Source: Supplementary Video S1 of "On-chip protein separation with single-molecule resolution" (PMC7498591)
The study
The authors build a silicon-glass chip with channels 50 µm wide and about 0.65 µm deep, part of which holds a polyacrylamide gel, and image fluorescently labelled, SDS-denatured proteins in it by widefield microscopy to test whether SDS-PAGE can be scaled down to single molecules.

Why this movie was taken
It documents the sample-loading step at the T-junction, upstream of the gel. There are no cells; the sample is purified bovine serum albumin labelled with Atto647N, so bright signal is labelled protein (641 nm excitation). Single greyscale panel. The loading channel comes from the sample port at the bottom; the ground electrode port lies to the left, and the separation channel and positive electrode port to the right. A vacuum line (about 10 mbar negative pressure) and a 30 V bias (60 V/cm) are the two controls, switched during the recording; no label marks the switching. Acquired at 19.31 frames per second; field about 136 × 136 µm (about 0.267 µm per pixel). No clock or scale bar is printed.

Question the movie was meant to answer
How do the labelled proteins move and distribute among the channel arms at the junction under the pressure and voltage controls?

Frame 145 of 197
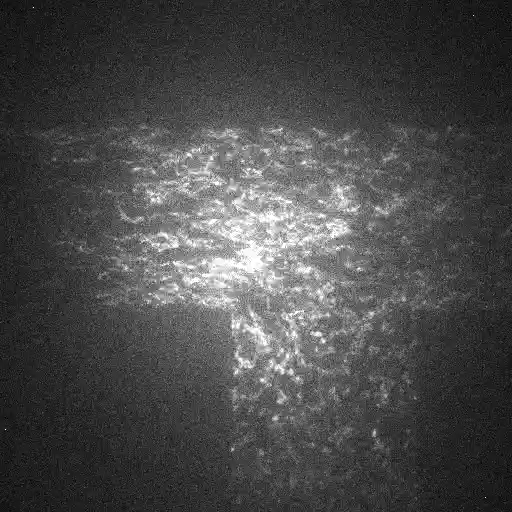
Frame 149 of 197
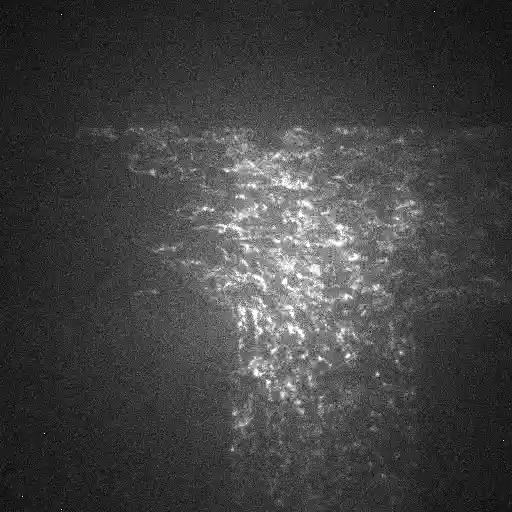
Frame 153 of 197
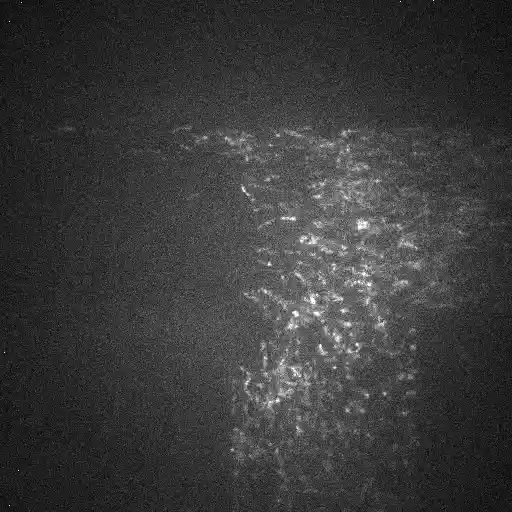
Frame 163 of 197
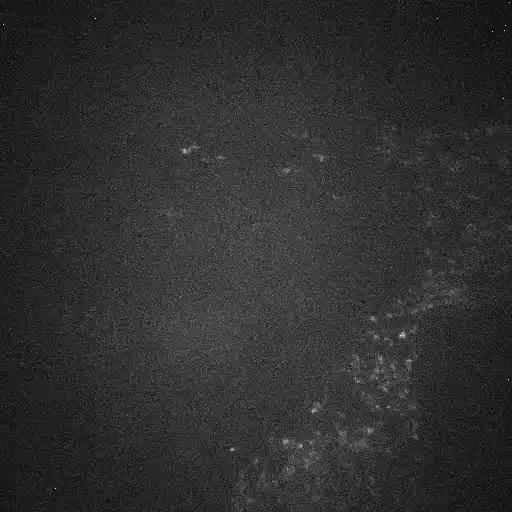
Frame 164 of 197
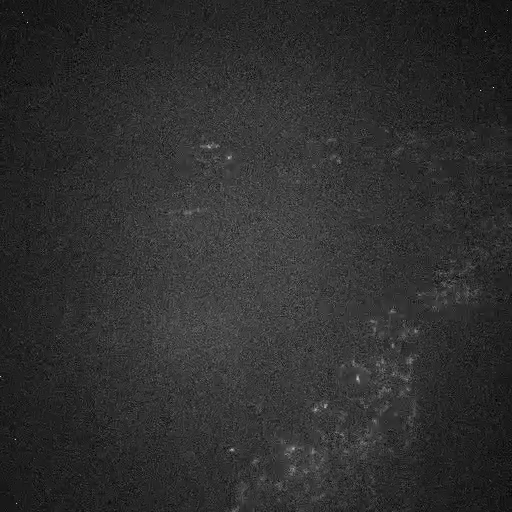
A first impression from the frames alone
Albumin divides between the separation arm and the loading channel, with a slow zone at the corner between these exits. Seen: after directed transport starts, albumin from the ground arm turns into the loading channel as well as continuing into the separation arm. The loading channel clears from its ground-side wall, and the last mobile proteins form a column against the separation-side wall. Known: one inlet feeding two outlets must have a dividing path that ends at a stagnation zone, and its position depends on the split. Inference: the loading channel is an active branch. The last bright protein gives a rough estimate of the split. It enters about a quarter of the channel width from the opposite wall and is about a third of the width away at frame 180, while it slows from about 130 to 100 µm/s. Both suggest that roughly 70-75% of the transport continues toward the separation arm. Diffusion makes this one-molecule estimate weak. The authors attribute the loading-channel movement to silicon leakage, but in so shallow a channel pressure backflow has nearly the same in-plane paths, so the pattern cannot identify the cause.

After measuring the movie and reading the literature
Protein stream splits, leaving a slow wall zone
In one recording, labelled albumin reaching a T-shaped channel divides when directed motion starts, roughly 70% toward the gel and 30% back toward the sample port, and the last molecules linger along one wall just inside the sample channel; the exact point where they part is only tentatively located.

Two limits come first. The junction appears in one movie and one switching event, and the cause cannot be tested without a neutral tracer, port currents or a glass chip. And the claim that lingering molecules turn back toward the gel failed its automatic test: of 14 wall tracks starting above y=350, 4 went up, 5 down and 5 stayed, no more upward than shuffled frames give.

What holds is the division itself. Albumin arriving from the ground arm goes both toward the gel and down the channel it was loaded from. Motion begins at frame 127, earlier than stated. In all four earlier pressure-off windows the loading channel shows no downward drift; in both later windows it does. It empties from its ground-side wall, and the last molecules lie along the separation-side wall. Below y=350 they go mainly down: 17 down, 8 up, 14 flat of 39, against 10.5 down and 13.5 up in shuffled frames.

The slow zone probably lies on the loading-channel wall rather than at the corner. A space-time plot suggests, by eye, that tracks part 10-13 µm below it, and two spots can be followed by hand round the corner toward the gel. This position is tentative.

I solved potential flow for this T. About 30% into the loading channel fits the single molecule's path and the median clearing times, and puts the dividing point 42 px below the corner. Other measures disagree: the speed ratio gives 10-22%, signal decay 40-50%, and the clearing map's rms also favours 50%. So "70-75% onward" is a reasonable centre, but the range is 50-90%.

The reader is right that the in-plane pattern cannot tell field from pressure. Timing helps: no earlier backflow, and creep in the ground arm toward the vacuum side. The one molecule tracked in the separation arm moves at 108-119 µm/s, near the 104.5 µm/s the paper reports beyond the gel. An electrical drive is therefore most likely; silicon leakage is the authors' inference, plausible since related silicon devices leak. Electro-osmosis and brief wall sticking remain open.

None of this is a discovery. The paper states that the plug divides, shows the oblique clearing in Fig. 2e and gives the leakage explanation. The stagnation point is textbook. Only a rough split and a tentative position are added.

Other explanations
1. Pressure or siphon backflow. For: nearly the same in-plane paths in so shallow a channel (established knowledge). Against: in 4 of 4 pre-onset windows the loading channel shows no downward drift, and residual creep in the ground arm is toward the vacuum side. About 8%.
2. Electro-osmosis with gel-induced return flow. For: would start with the field. Against (inference only): on negative walls it should run toward ground and draw fluid up the loading channel; wall coatings could change this. Needs a neutral tracer. About 10%.
3. Wall sticking instead of a slow zone. For: molecules linger, 19 of 53 wall tracks moved 6 px or less net, and one fixed spot sits on the opposite wall; the paper says under 1% adsorb. Against: the group as a whole moves down and empties. About 7%; brief sticking is not excluded.
4. Diffusion of molecules already in a weak-field region, without a resolved dividing point. For: the shuffle test. Against: model path and clearing map. This affects the position claim, not the split; about 20%.
5. Bleaching or illumination mimicking clearing. Against: clearing edge travels through the arms and is oblique; pressure-off loss is slow. Under 3%.

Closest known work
PMC7498591 (source; opened): the same division, in the same movie, with the silicon explanation. Left as new: only an approximate split (about 30%, range 0.1-0.5) and a tentative wall position.
PMC6187859 (opened in passages): silicon micro/nanofluidic devices lose channel current through the silicon; makes the mechanism plausible, no T split.
PMC3131580 (opened in passages): electrophoresis-chip injection with sample leakage and pull-back; different geometry, dye and DNA, no silicon leak.
PMC11051830, PMC8000871 (not opened; openings only): stagnation-point trapping in general.
A dividing path ending in a stagnation point is textbook knowledge.

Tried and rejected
Automatic wall tracking as proof of two-way departure: did not beat shuffled frames for upward motion. Cross-correlation speeds as a split measure: lag 1 biased by overlapping streaks, lag 2 noise in fast arms; kept for direction and onset. Signal decay with diffusion (10, 40 µm²/s): favours 0.4-0.5, disagrees with centroid; bleaching confounds. Clearing-map rms: favours 0.5, dominated (my judgement) by noisy lower-right blocks; median residual favours 0.25-0.35. Duplicate frames: none.

